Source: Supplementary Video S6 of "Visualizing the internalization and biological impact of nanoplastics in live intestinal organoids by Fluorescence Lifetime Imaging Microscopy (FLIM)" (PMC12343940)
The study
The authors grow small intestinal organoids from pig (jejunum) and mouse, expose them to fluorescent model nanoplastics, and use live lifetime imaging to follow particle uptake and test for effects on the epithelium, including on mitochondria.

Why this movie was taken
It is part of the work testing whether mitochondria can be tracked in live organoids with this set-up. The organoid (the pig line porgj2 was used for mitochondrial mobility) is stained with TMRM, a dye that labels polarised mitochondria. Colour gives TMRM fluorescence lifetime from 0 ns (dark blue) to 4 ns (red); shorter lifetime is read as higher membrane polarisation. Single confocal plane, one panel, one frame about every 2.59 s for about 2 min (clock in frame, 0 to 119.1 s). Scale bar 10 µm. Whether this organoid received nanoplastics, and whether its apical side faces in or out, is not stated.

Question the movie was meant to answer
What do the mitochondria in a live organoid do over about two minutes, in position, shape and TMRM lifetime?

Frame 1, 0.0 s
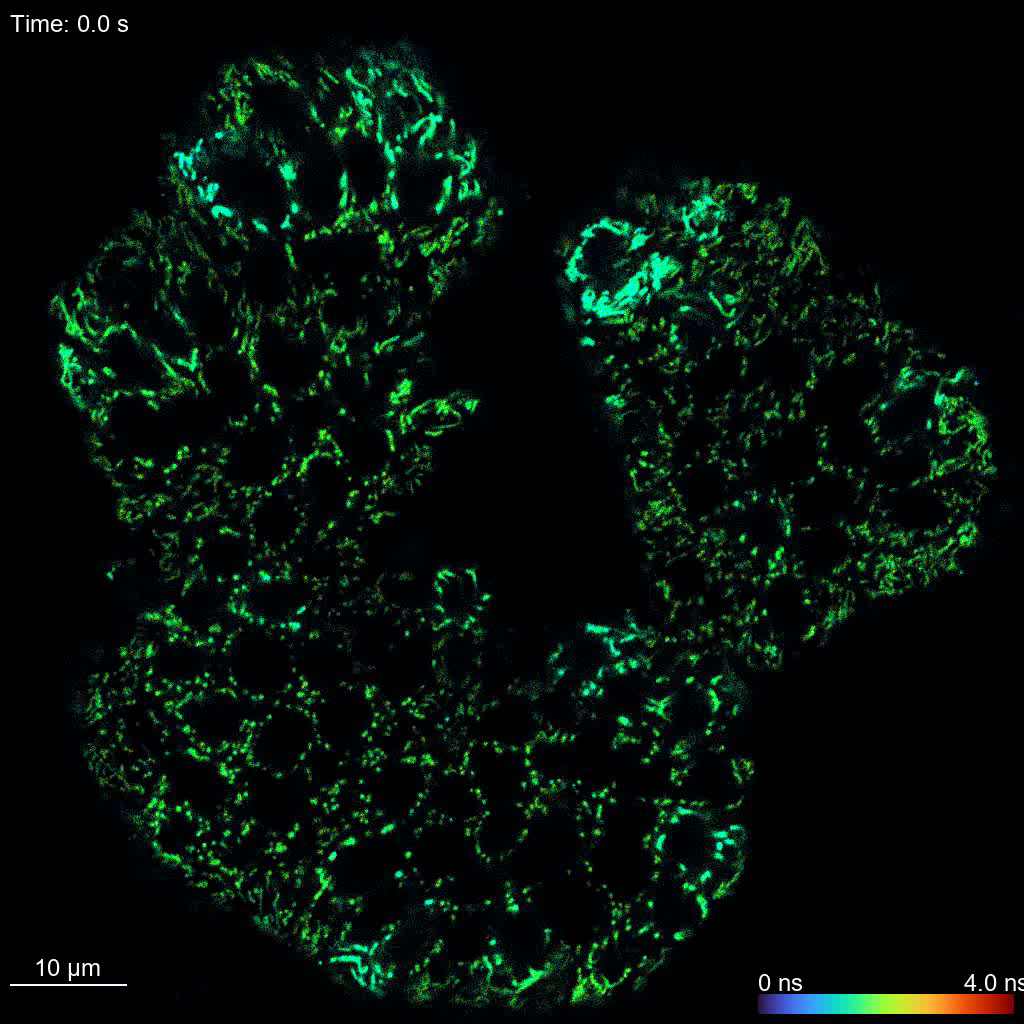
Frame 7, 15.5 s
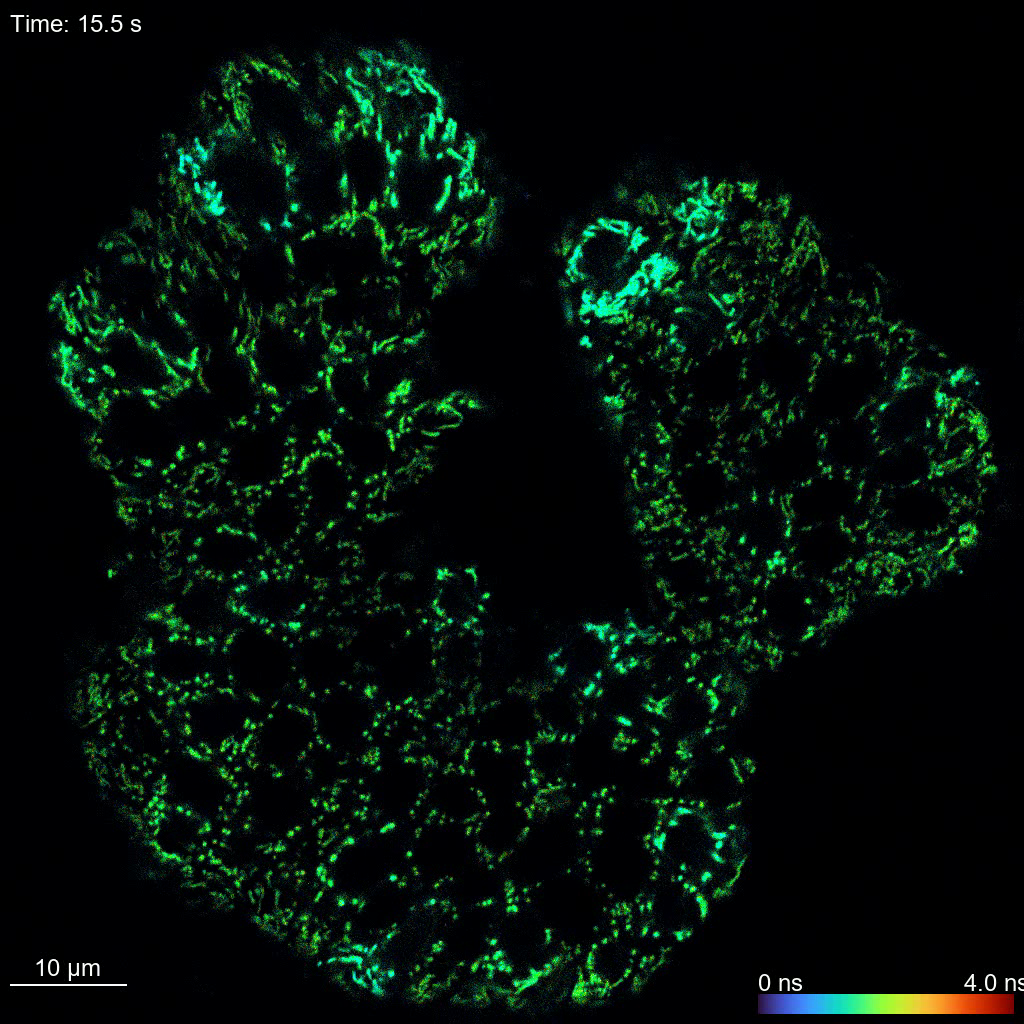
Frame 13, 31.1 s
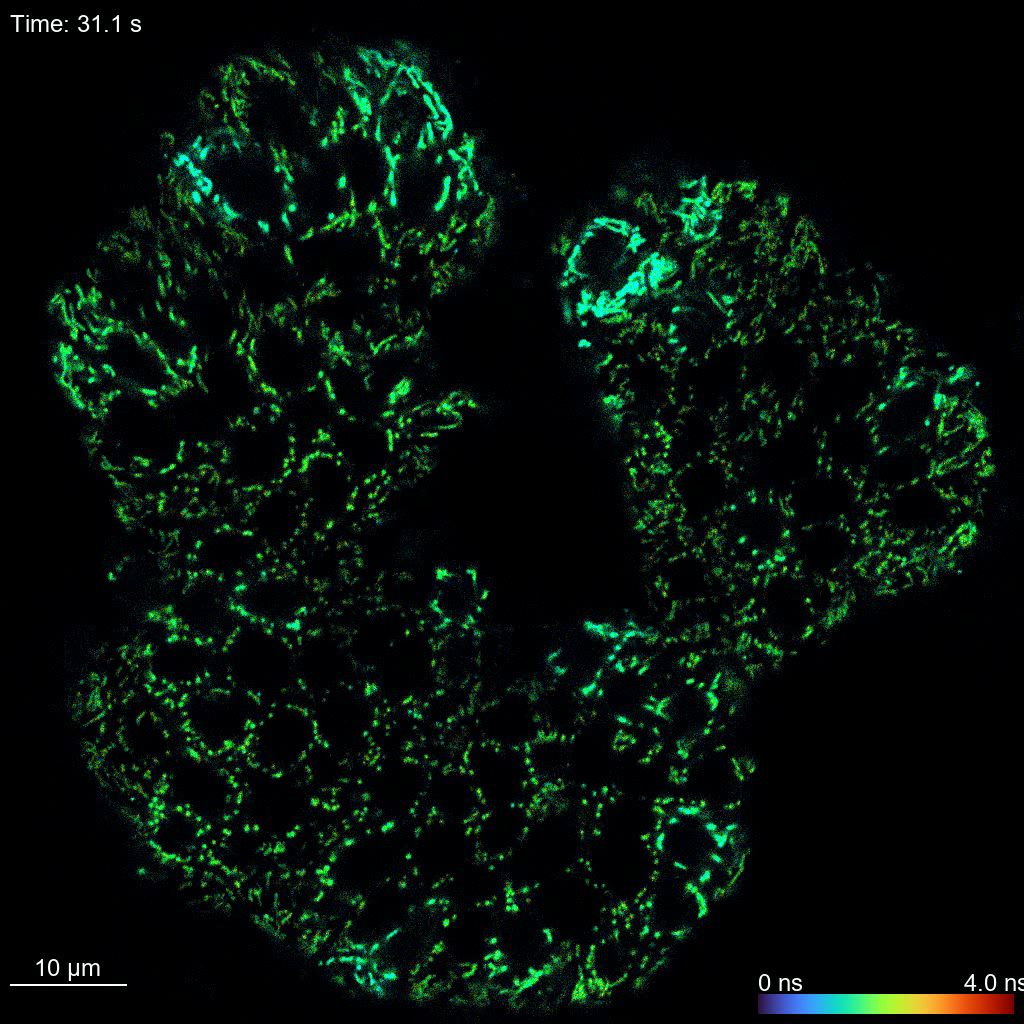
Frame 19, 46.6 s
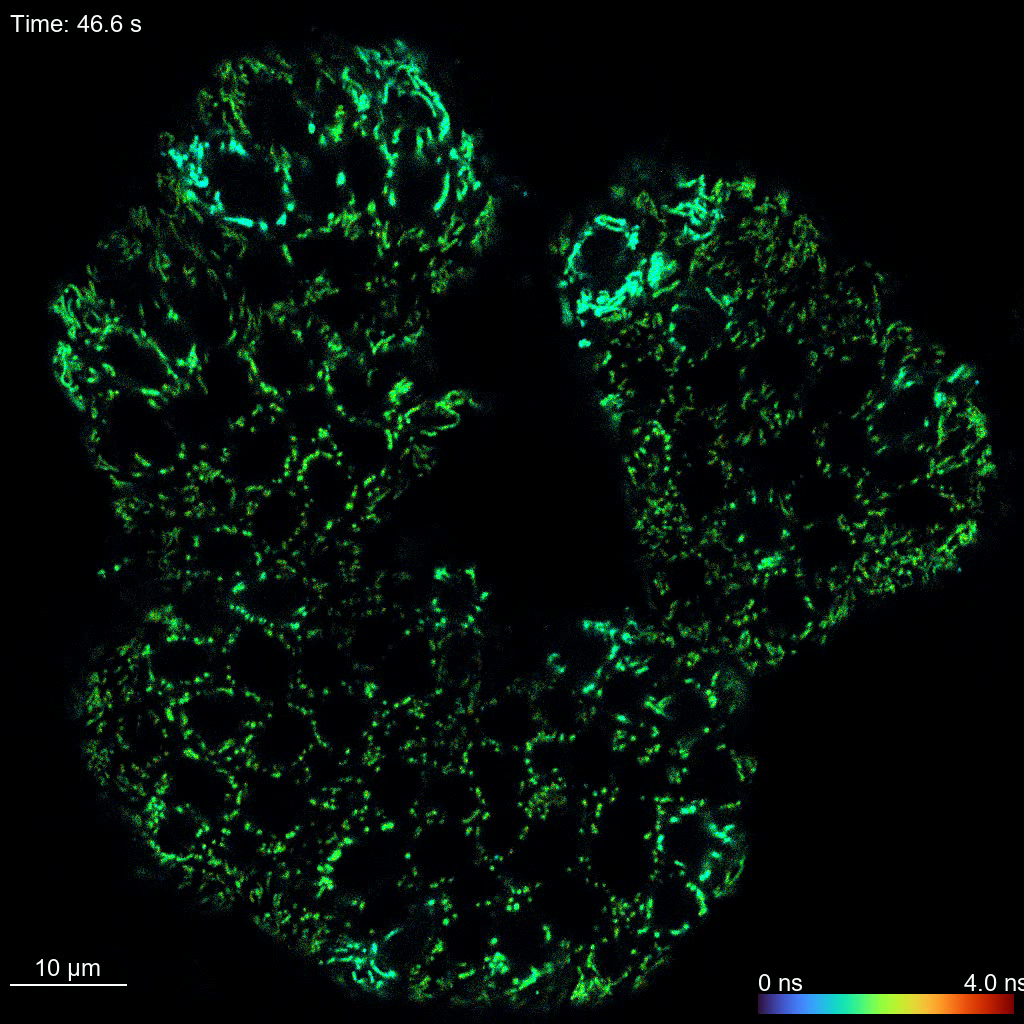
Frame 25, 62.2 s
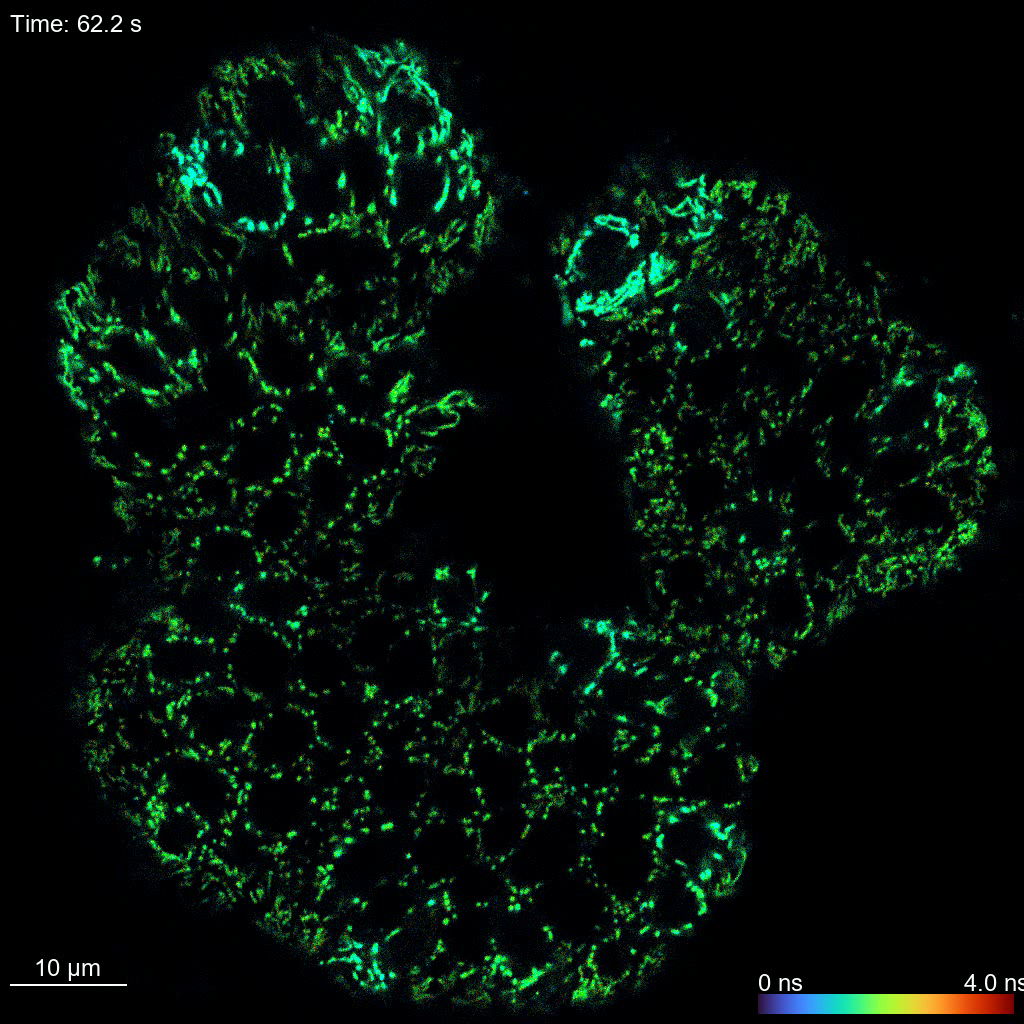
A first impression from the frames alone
One cell gathers its mitochondria from a perinuclear chain into a compact rosette at its outer end. Seen: at 0 s the short-lifetime mitochondria form a loose chain along one side of the dark space. From about 60 s they gather at its outer end, and by about 101-109 s they form a rounded tangle of curled filaments roughly 3-4 µm across, while the inner side is left with separate bodies. The notes measured about twice the starting signal at that end but only about a fifth more along the whole side. Most other rearrangements in the movie reverse, whereas this net gathering lasts to the end. Known: dynein can carry mitochondria toward microtubule minus ends, and mitochondria can also cluster where local energy or calcium demand is high. Inference: the rosette may mark a microtubule-organising site, a signalling or secretory pole, or an early stress or pre-division reorganisation. TMRM lifetime stays short, so collapse after depolarisation is unlikely. Mitochondria rising into the plane remain the main alternative.

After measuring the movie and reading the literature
Mitochondria form a rosette at one cell's edge
Over about 90 seconds the bright mitochondria in one gut organoid cell build up into a 3-4 µm knot of curved filaments at the cell's outer corner, but most of the added signal was not in the imaged slice before, so the cell may have turned its network through the slice rather than gathered it.

The test that would decide this, a z-stack of the cell, cannot be run: the movie has one plane. What follows concerns one event, in 1 of the 10 brightest short-lifetime regions inspected and in neither of two other TMRM movies searched.

One cell on the outer flank of the upper lobe has bright mitochondria with short TMRM lifetimes. At first they lie as a loose chain beside a dark, probably nuclear, space. A tangle grows at the chain's outer end and by 100-119 s is a rounded knot of curved filaments 3-4 µm across. This is real in the pixels: signal at that end rises about 2.4-fold (2.0-2.9 across thresholds and boxes), and it ranks first in a search for rosette-sized gains. Drift, bleaching, saturation and compression do not account for it.

The word "gathers" is where the observation overreaches. If the chain had simply moved outward, the rest should lose what the end gains. Within the side it loses only 23-34% of that amount; within a box around the whole cell, 1-3%. The pool's radius is the same at start and end. Some bodies visibly travel outward along the arc, so part is true transfer, but others travel inward. The rise starts near 20 s rather than 60 s and has slipped about 15% from its peak by the end. Other places change just as steadily, up and down.

Most of the new signal therefore entered from where this plane could not see it. Late on, this is not a whole-tissue focus shift: just below the rosette the pattern holds (correlation 0.83, frames 32 to 47) while the rosette is remade (0.50). Earlier, a mild tilt of the lobe remains possible. I infer that a mobile 3D network turned or rose through the plane, with some in-plane transport. True accumulation at the outer pole is the main rival.

Lifetime is flat at about 1.4 ns, so collapse after depolarisation has no support. A microtubule-organising site, secretory pole or pre-division state is untested: there are no markers, and polarity is not stated.

The authors report rapid movement in this video and warn that single-plane imaging misses the third dimension; Figs 6, S14 and S15 plot per-organoid averages. The nearest biology is the basal mitochondrial hotspot of maturing fish enteroendocrine cells, formed over days. What is left as new is a single minute-scale case in an unidentified pig cell.

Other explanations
1. True accumulation at the outer pole from the whole cell volume, about 22%. For: the end's share rises from 0.4 to 0.7 (rho of end signal with time 0.95), the rest of the side falls (rho -0.75), approach is visible on the kymograph, late neighbours stay in focus. Against: most mass arrives unseen, the peak is falling at the end, directions are mixed. Test needed: z-stack; cannot be run.
2. Whole-lobe tilt or focus drift, about 8%. For: smoothed signal rises 1.1-1.3-fold at the top of the lobe and falls to 0.88-0.95 at lower left; the tip cell gains too. Against: late correlation of the tissue beside it.
3. Onset of division or actin-driven mixing, about 3%. For: clustered, coiled mitochondria. Against: no visible rounding, division or fragmentation. Test needed: DNA or actin marker; absent.
4. Early stress or death, about 2%. For: perinuclear clustering precedes death in other systems. Against: lifetime stays short, no cytosolic flooding as in the failing cell of S4, and the published clustering was shown at 90 min.
Microtubule-organising site and secretory pole: no test is possible in this movie.

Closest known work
Nearest, PMC11112165 (opened): zebrafish enteroendocrine cells develop mitochondrial hotspots at the basal membrane and neck as they mature. Same: a gut epithelial cell with a local mitochondrial cluster at one end. Differs: days not minutes, fish not pig, cell type known. Left as new: one unidentified pig cell in which such a cluster appears in a single plane within about 90 s.
PMC12343940 (source, opened): same movie, general movement and the z caveat; not this event.
PMC5056443 and PMC11076292 (opened in part): actin waves cycle through mitochondrial subpopulations in about 14 min, causing fission in interphase and bursts of motility in metaphase. Same: local reorganisation over minutes. Differs: flat cell lines with labelled actin, fragmentation rather than coiled filaments.
PMC8835529 (opened in part): monopolar perinuclear mitochondrial clustering linked to tumour-cell death, seen at 90 min with altered potential; here lifetime is unchanged.
PMC6598784 (not opened): dynein-dependent clustering in virus infection; abstract only.

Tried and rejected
Drift, bleaching, saturation, duplicate frames and keyframe flicker do not produce the rosette. Radius of gyration as proof of compaction failed. Largest-component size was uninformative: it rises with brightness and joins the chain. A lifetime-gated mask of dim green filaments was too noisy (correlation 0.1-0.35), so unmasked intensity just below the rosette was used. Automated kymograph shifts hit the search limit in several windows and are not used. Share-change per short-lifetime region was confounded by neighbours entering the box edges, and in the rosette's own region it picked an edge site; only its images are used. Searches for mitochondrial whorls or swirling, and for clustering in live organoids, found no matching minute-scale event.

